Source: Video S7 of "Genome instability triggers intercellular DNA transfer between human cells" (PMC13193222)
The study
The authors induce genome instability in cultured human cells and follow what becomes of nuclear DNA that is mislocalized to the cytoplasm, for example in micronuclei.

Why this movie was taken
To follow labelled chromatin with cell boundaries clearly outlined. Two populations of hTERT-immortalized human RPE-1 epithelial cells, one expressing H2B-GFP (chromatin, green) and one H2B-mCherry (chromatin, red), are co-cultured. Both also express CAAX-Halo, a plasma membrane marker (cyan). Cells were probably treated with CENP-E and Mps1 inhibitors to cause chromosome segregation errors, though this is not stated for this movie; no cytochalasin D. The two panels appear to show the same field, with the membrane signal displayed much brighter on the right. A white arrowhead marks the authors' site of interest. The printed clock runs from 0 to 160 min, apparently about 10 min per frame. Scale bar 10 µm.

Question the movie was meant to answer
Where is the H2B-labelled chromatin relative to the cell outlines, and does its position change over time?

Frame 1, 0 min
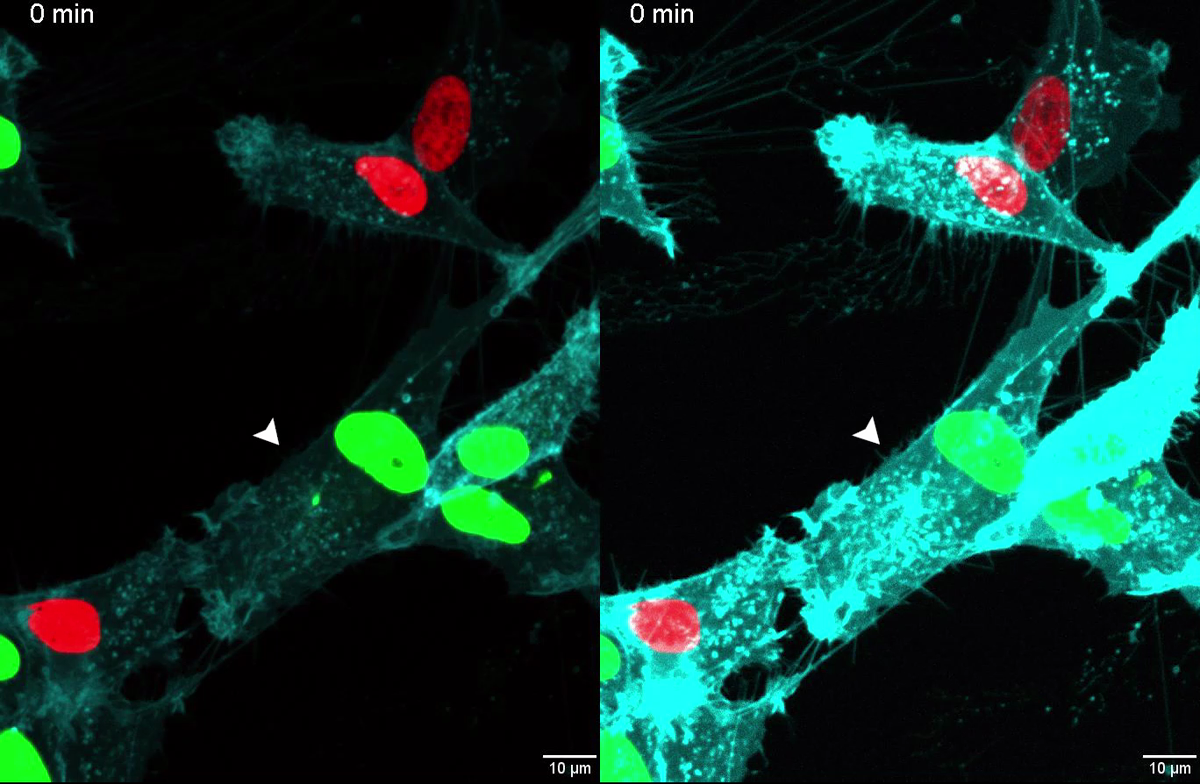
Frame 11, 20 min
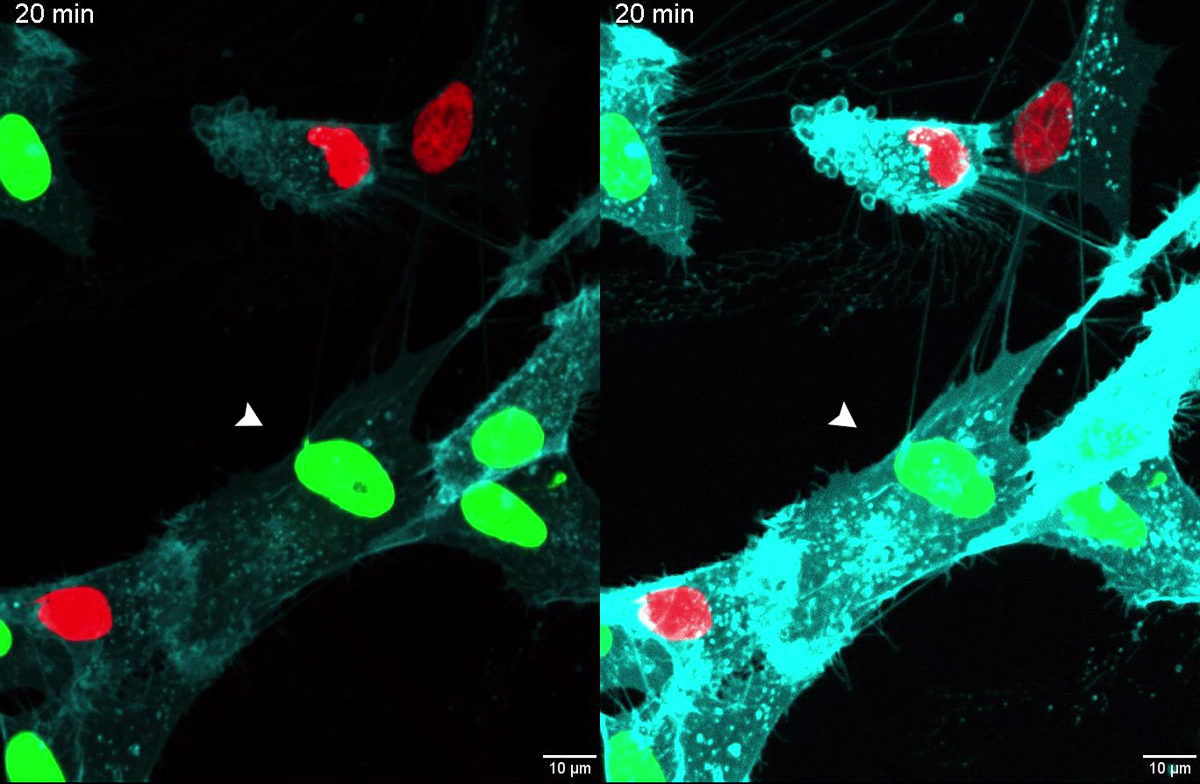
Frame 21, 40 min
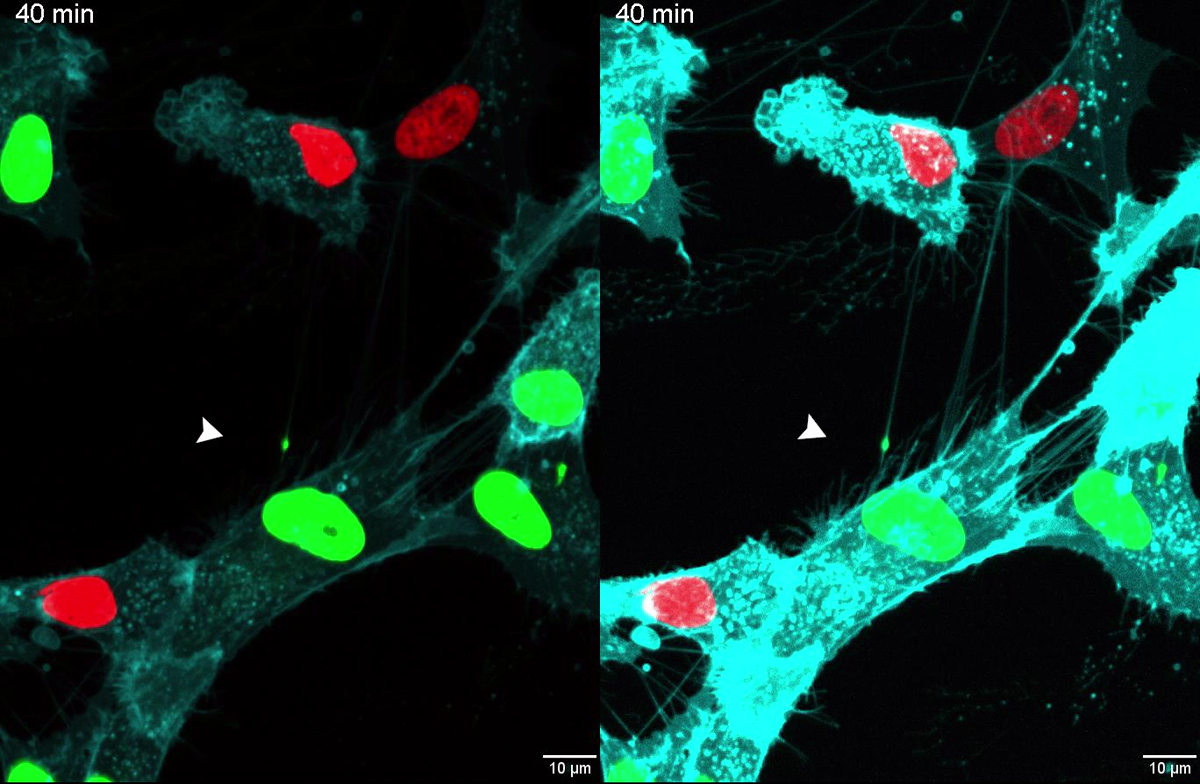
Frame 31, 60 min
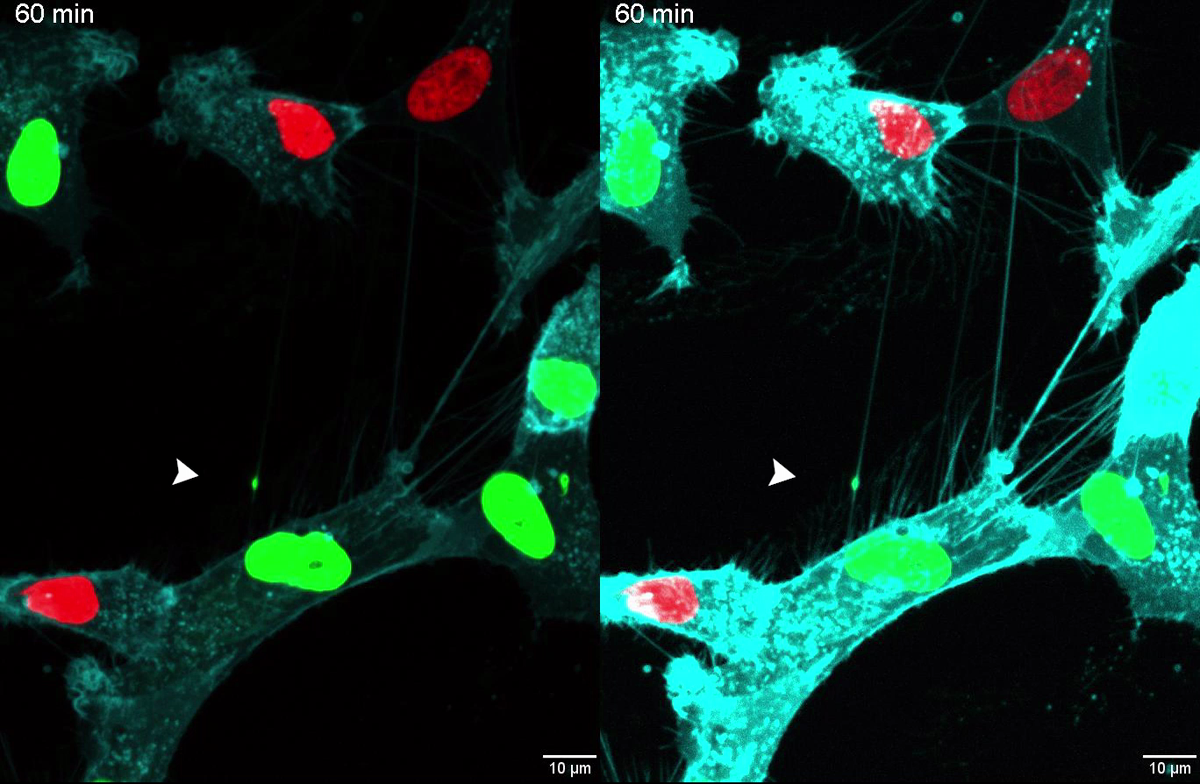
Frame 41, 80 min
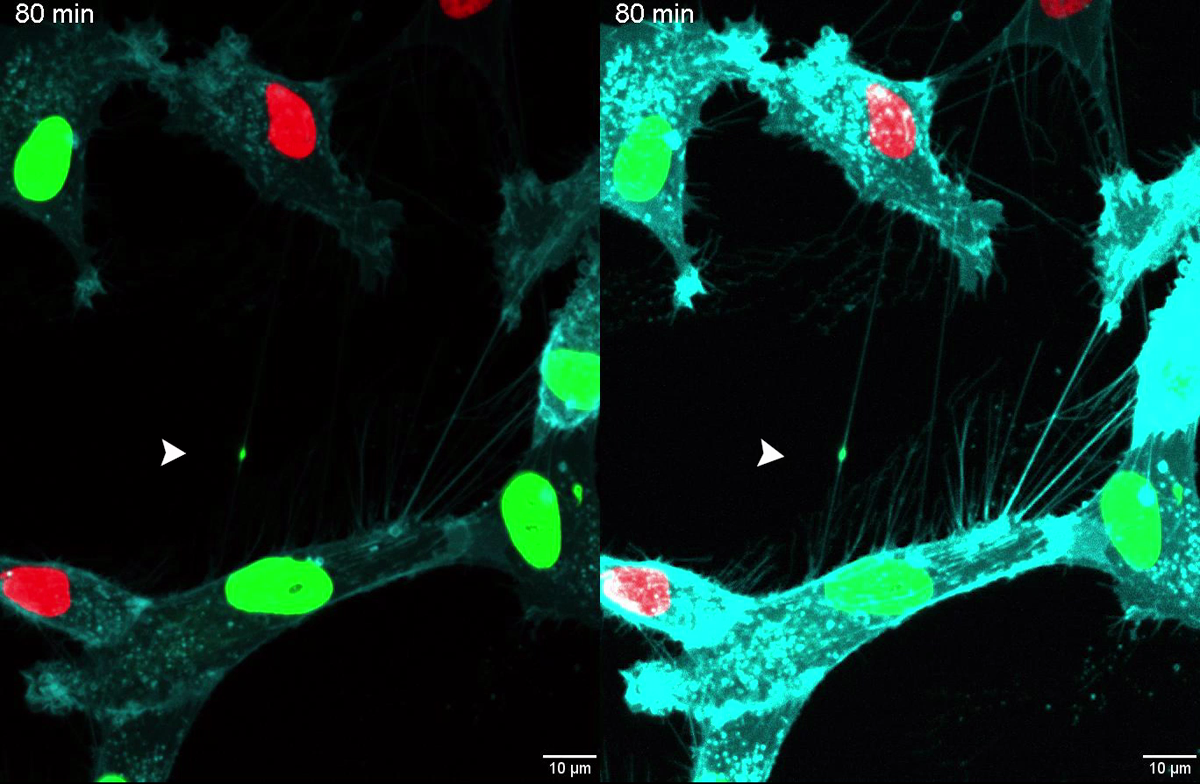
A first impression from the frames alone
Another membrane strand appears to end in a bulb over a nucleus, not at the cell margin. A round CAAX-bright body overlies this nucleus from early on and stays with it as the nucleus moves and turns. From about 40-60 min a straight strand seems to run from it toward a neighbour, and by 120-160 min the strand is long and clear. This is not explained in the notes. It may be a strand from another cell whose tip is attached to, or pushed into, this cell above the nucleus, possibly an engulfed end. It could also be a strand drawn from the dorsal surface, since the nucleus is where the cell is thickest. If real, it parallels the transferred fragment's final position and suggests that links can be anchored near nuclei.

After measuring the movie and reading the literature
Membrane strand ends in bulb over nucleus
In one cultured cell, a thin membrane thread that lengthened to about 40 µm as a neighbouring cell slid away ended in a 2.5 µm round membrane body lying over the cell, roughly above its nucleus, instead of at its edge.

This is one strand in one cell. Ownership, depth and DNA content of its bulb cannot be tested here: both cells carry the same membrane label, no z information is shown, and nuclear green is saturated.

At the start a bright cell lies across a dimmer H2B-GFP cell, then withdraws upward. At its edge, over the dimmer cell's nucleus, sits a round CAAX-rich body. The first reader proposed that a strand ends in it. The pixels agree. The body is present at 17 of 17 real time points, 2.2-2.8 µm across, with no growth. A strand enters it from above. In the bright panel this exceeds the 95th percentile of random points nearby at 13 of 17 time points, including all 9 from 70 to 150 min, and exceeds the scan below the body at 17 of 17.

Some results go the other way. The strand fails the random-point test at 40, 50, 60 and 160 min, and passes at only 1 of 17 in the dim panel. A second round body in the same cell gives a weaker but non-zero signal.

Two details change the first reader's story. A short link between body and neighbour is visible from 10 min, and visible length grows from about 4 µm to 21 µm at 100 min and 41 µm at 120 min. Its direction shifts at 30-40 min, so continuity is likely but not proven. And the body is not held by the nucleus: the nucleus turns about 107° one way while the body moves around its centre the other way, and at 40-70 min it sits on the nuclear rim. Its position most likely records where the cells overlapped (inference).

The best explanation (65%) is a tether formed as the cells separated, with a swollen end left on or in the partner. A migrasome is the main rival: the size fits, but the body is full-sized before the strand lengthens.

The companion CAAX movie showed no such bulb in the frames viewed, 0 of 1. In the source paper, Fig. S1C appears to be a rotated crop of this movie, showing only the arrowed DNA transfer; this cell is cropped out. No text passage read mentions it.

The ingredients are known. ARPE-19 nanotubes form by separation and their ends 'are often close to cell nuclei' (PMC3310865); a closed tip inserted in a neighbour has been seen by electron microscopy (PMC6341166). What is left as new is a live view of one bulb-shaped end persisting for 160 min. Z-sections and two membrane colours would settle ownership and depth.

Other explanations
1. Migrasome at the tip of a retraction fibre, resting on another cell: 20%, overlapping in kind with the best explanation. For: 2.5 µm is within the 0.5-3 µm given for migrasomes in RPE cells (PMC11352285). Against: full size before the strand lengthens, no growth in 17 time points. No marker, so not excluded.
2. Tether pulled from the host's own surface, the bulb being its base: 10%. For: shared label, unresolved far end. Against: closed round body of constant size, brighter than the host granules measured; neither point settles ownership.
3. Host vacuole with a strand meeting it by chance: 4%. For: the host has another round CAAX body of up to 129, and the strand fails the null at 4 of 17. Against: strand and bulb move together over about 20 µm, and upward exceeds downward at 17 of 17.
4. Display or compression artefact: 1%. The bulb is in both panels throughout; the strand is clear only in the boosted panel.

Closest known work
NEAREST: PMC3310865 (passages opened), ARPE-19 nanotubes: all observed tubes formed as cells separated after contact, mean length 43.6 µm, and 'the ends of TNTs are often close to cell nuclei'. Same: related cell type, formation, length, end near a nucleus. Left as new: a micrometre-sized bulb at the end, followed for 160 min and moving relative to the nucleus, in one cell.
PMC6341166 (passages opened): by FIB-SEM one neuronal tube was inserted in the apposing cell and closed at its tip. Same: possible end inside a partner. Differs: fixed neuronal cells, 220 nm tube, no micrometre bulb described.
PMC11352285 (passages opened): 0.5-3 µm migrasomes on retraction fibres of RPE cells. Same size and form; the passages read do not place one over another cell.
PMC7617726 (passages opened): migrasome review, uptake by recipient cells.
PMC3946293 (passages opened): VE-cadherin trans-endocytosis between endothelial cells; a related process without a long tether in the passages read.
Seen only as search abstracts: PMC4063716, PMC11257967.

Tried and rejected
Nuclear anchoring: bulb and nuclear axis turn in opposite directions. Strand first appearing at 40-60 min: a short link is visible from 10 min, although its identity with the later strand is not proven. Strand running on below the bulb: upward exceeds downward at 17 of 17 in the bright panel. Random-point null: passed at 13 of 17 in the bright panel, 1 of 17 in the dim panel. Automatic curved tracing to the far end: jumps to crossing strands. Nuclear indentation or DNA in the bulb: not testable, green saturated. Repeat in the companion movie: none seen.

